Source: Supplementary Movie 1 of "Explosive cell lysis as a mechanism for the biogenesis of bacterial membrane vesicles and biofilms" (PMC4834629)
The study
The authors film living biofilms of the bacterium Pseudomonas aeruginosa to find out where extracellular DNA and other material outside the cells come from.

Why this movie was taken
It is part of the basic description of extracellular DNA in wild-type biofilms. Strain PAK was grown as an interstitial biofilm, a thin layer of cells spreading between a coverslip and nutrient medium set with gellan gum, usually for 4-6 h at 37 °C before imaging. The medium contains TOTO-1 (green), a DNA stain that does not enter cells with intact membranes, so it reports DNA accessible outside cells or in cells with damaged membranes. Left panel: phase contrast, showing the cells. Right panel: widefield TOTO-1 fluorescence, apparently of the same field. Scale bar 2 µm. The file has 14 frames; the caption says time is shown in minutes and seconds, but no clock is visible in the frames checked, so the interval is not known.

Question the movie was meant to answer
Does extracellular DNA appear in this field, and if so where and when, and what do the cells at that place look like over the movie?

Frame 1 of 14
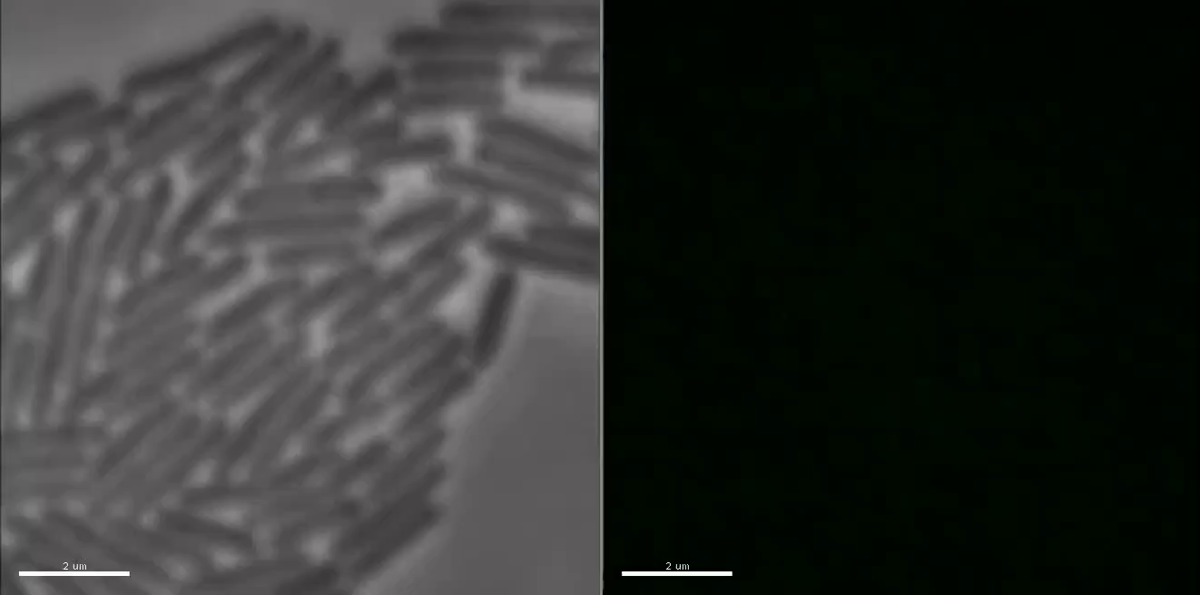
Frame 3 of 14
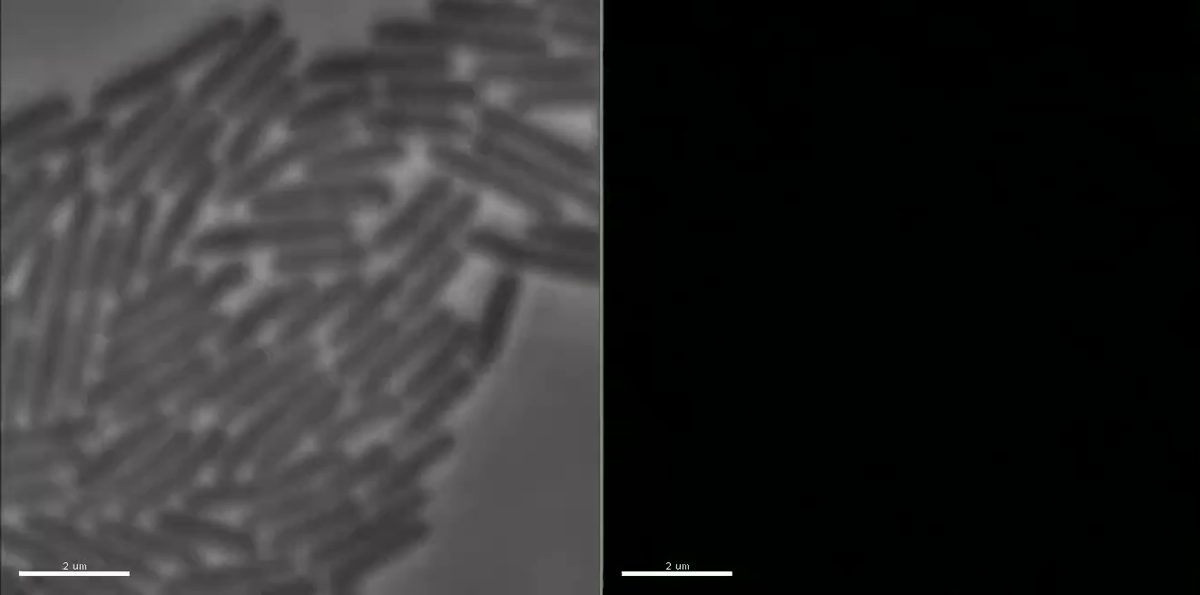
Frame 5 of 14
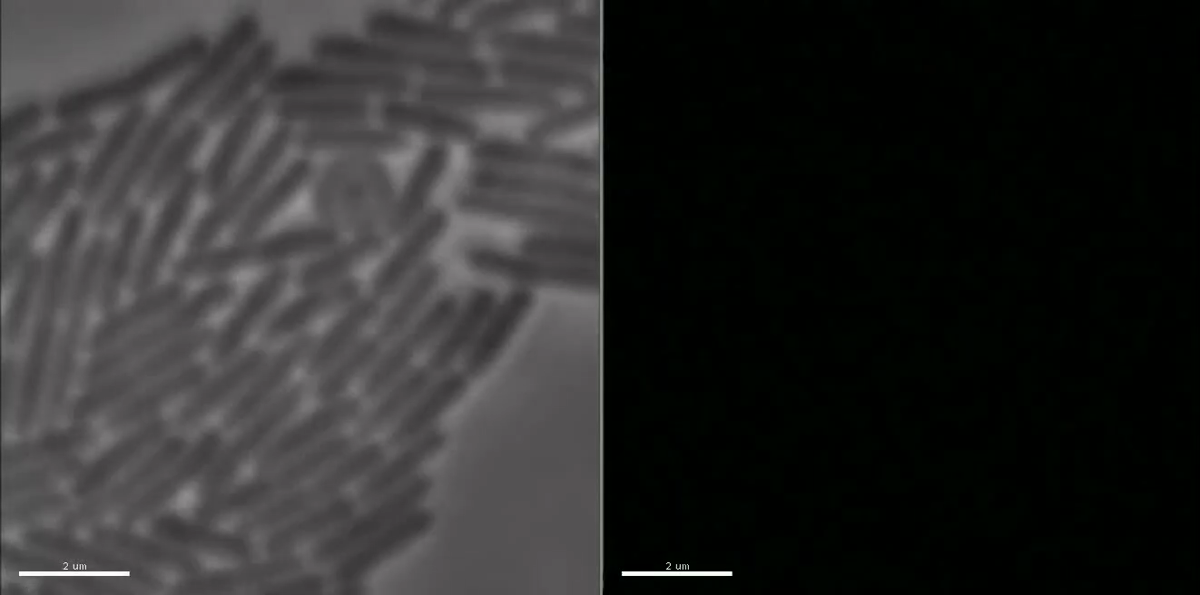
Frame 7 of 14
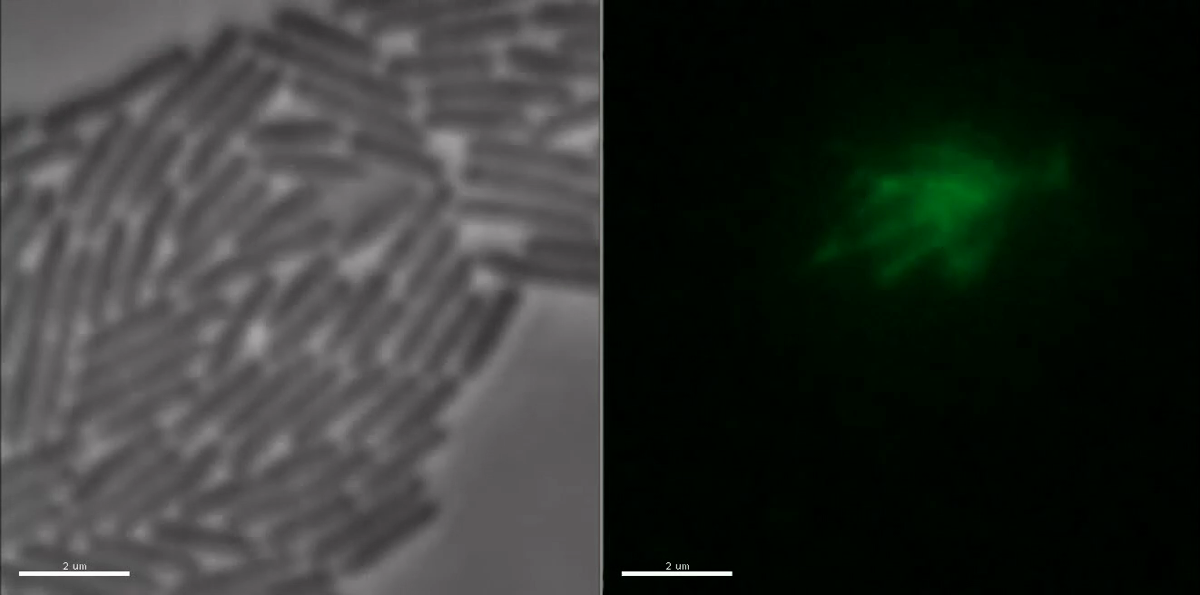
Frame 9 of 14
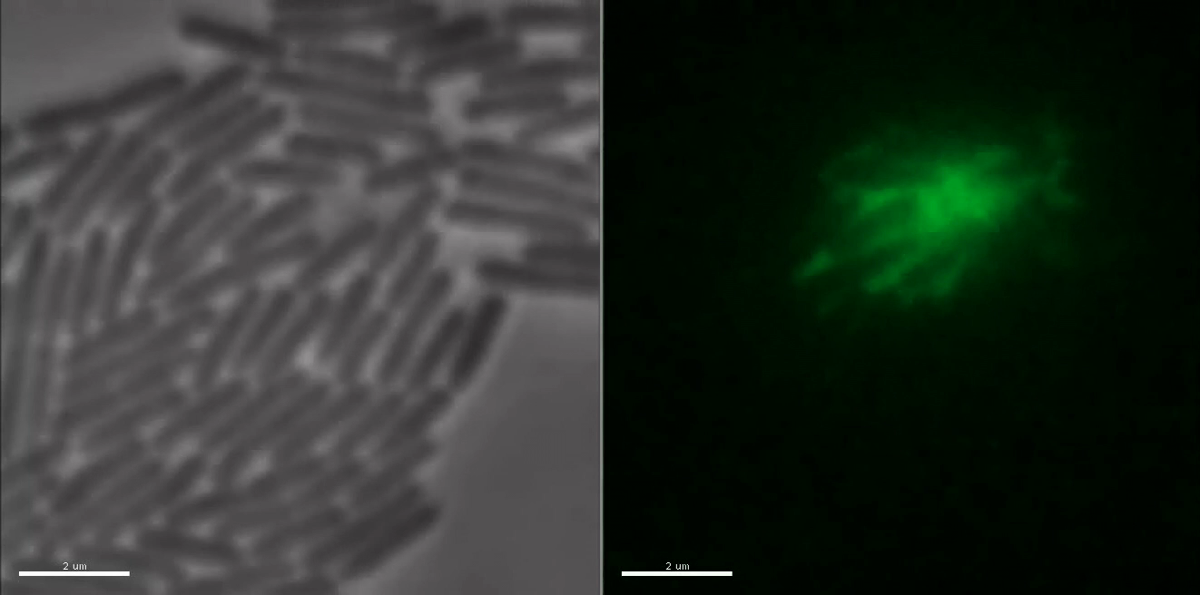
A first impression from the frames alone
A round cell that excludes TOTO-1 bursts, and is the only visible source of extracellular DNA. Seen: rods occupy the site through frame 3. A pale round cell about three rod-widths across is there in frames 4-5 with no TOTO-1. In frame 6 it is gone and stained DNA radiates from the same spot. Established: a Gram-negative rod becomes round when its wall stops resisting turgor, and TOTO-1 is kept out by intact membranes. Inference: the wall failed first and the membranes later, so DNA came from sudden lysis rather than secretion or gradual leakage. The pause between rounding and bursting spans at least one frame step and suggests a short-lived, membrane-held intermediate.

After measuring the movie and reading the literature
A bacterium turns round, then bursts, spilling DNA
One rod-shaped bacterium in a crowded layer swells into a ball that shows no detectable outside-DNA dye, then vanishes within seconds and leaves a spreading patch of DNA, which is exactly the event the paper was published to report.

What goes against the reading comes first. The movie holds one event, has no mutant control and is too slow to see wall and membrane fail separately. In one of the three events filmed with a DNA dye (S6), the round cell was stained before it burst. So a dye-tight round stage is not a rule.

The observation itself holds. Rods occupy the site through frame 3, a pale ball is there in frames 4 and 5, and in frame 6 it has gone. TOTO-1 over the ball equals control discs (2.79 against 2.66 +/- 0.45; 2.43 against 2.26 +/- 0.37), then jumps to 54. A 2% dose of that later signal would have been found, though darkness clipped before export is beyond reach. The first green patch is single. Small detached spots from frame 8 lie within 34 pixels of its edge and may have spread from it, so "only source" is kept for frames 6-7.

Fig. 1b appears to be the same cell, its 0, 10 and 20 s panels matching frames 3, 5 and 7 by eye. That gives about 5 s per frame and a round life of 5 to 15 s.

Across six movies, seven of seven bursts follow a round cell, and six of seven show the rod first. Another round cell, in S3, never burst. The two S4 events happened without stain or excitation light. These movies were chosen to show bursts, so the counts say nothing about DNA released in other ways. The paper's own count, 150 of 150, does.

Is the ball sealed? Dye was undetected in the main cell and in S3 until its last round frame, where a faint patch (10.1 against 9.15 +/- 0.33) may be a burst between exposures. In S5 the ball keeps about 86% of its GFP signal and loses nearly all 5 s later. In S6 the signal doubles over three minutes while the outline stays constant. Focus or DNA on the surface could explain that; a leak could too.

Wall failure by the endolysin Lys is untested in these pixels. It rests on the paper's deletion and catalytic mutant; the holin test was published in 2021. Imaging light raises the burst rate and may have provoked this cell.

Verdict: a real event, already the headline of its paper (Figs 1b and 6a). The only remainder is the stained ball in S6, visible but undiscussed in Fig. 4a. It needs many cells and a holin mutant; if a larger sample shows no early staining, or staining without holins, the holin reading falls.

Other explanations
1) Slow leakage or secretion from intact rods: against, green is at background through f5 and steps up at the vanished cell; about 1%. 2) Dye enters gradually while round, hidden by display scaling: 2% would show in decoded pixels, but export clipping is possible and S6 shows pre-burst staining; 15-20%. 3) The round object is an end-on or out-of-plane rod: against, about three rod widths, two frames, and the same form outlined by membrane dye in S9; below 2%. 4) Imaging light triggered this burst: for, explosions about 0.4 vs 2.1 per 15 min without and with fluorescence (read off Fig. 2a); against it being necessary, 2 of 2 S4 events occur without excitation light. Untested for this cell; a trigger, not another mechanism. 5) DNA from several cells: one patch at onset and one missing cell; below 3% at onset, not excluded for the later small foci.

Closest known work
PMC4834629 (source, opened): same event, order and conclusion; nothing of the main claim is left as new. What is left is the pre-burst staining in S6, visible in its Fig. 4a but not discussed in the text read. PMC8131026 (opened, passages): the holin test asked for; the alpB/cidAB/hol triple mutant falls to delta-lys levels (rate ratio 0.07), AlpB or Hol suffices in interstitial biofilms; it counts release sites, not rounding or dye entry. PMC8289217 (opened, passages): phage-infected E. coli round before lysis in 21/103 (20%) with one phage and 106/118 (90%) with T7; other species and trigger. PMC8609362 (opened, passages): pyocin-expressing PA14 xerC cells lyse explosively; without holin and lysin they die later by another mode; not biofilm DNA. PMC10865782 (abstract only): lambda lysis is usually polar and leaves a rod-shaped ghost. PMC10710452 (abstract only): explosive lysis gives eDNA in Burkholderia.

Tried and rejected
Residual dye in the main round cell: none above controls. Dye in S3 round cells: 2 of 2 at control level in f2-f5; in f6 the one about to vanish reads 10.1 vs 9.15 +/- 0.33 while still round in phase. The red patch reaches beyond the cell, so I read it as a burst between phase and fluorescence exposures, but a brief leak is not excluded. Repeated frames: none. Automatic sizing: failed. Rounding geometry as the whole cause of S6 brightening: rejected, signal doubles at constant phase area. 'Only visible source' for all frames: dropped, kept for f6-f7 only.

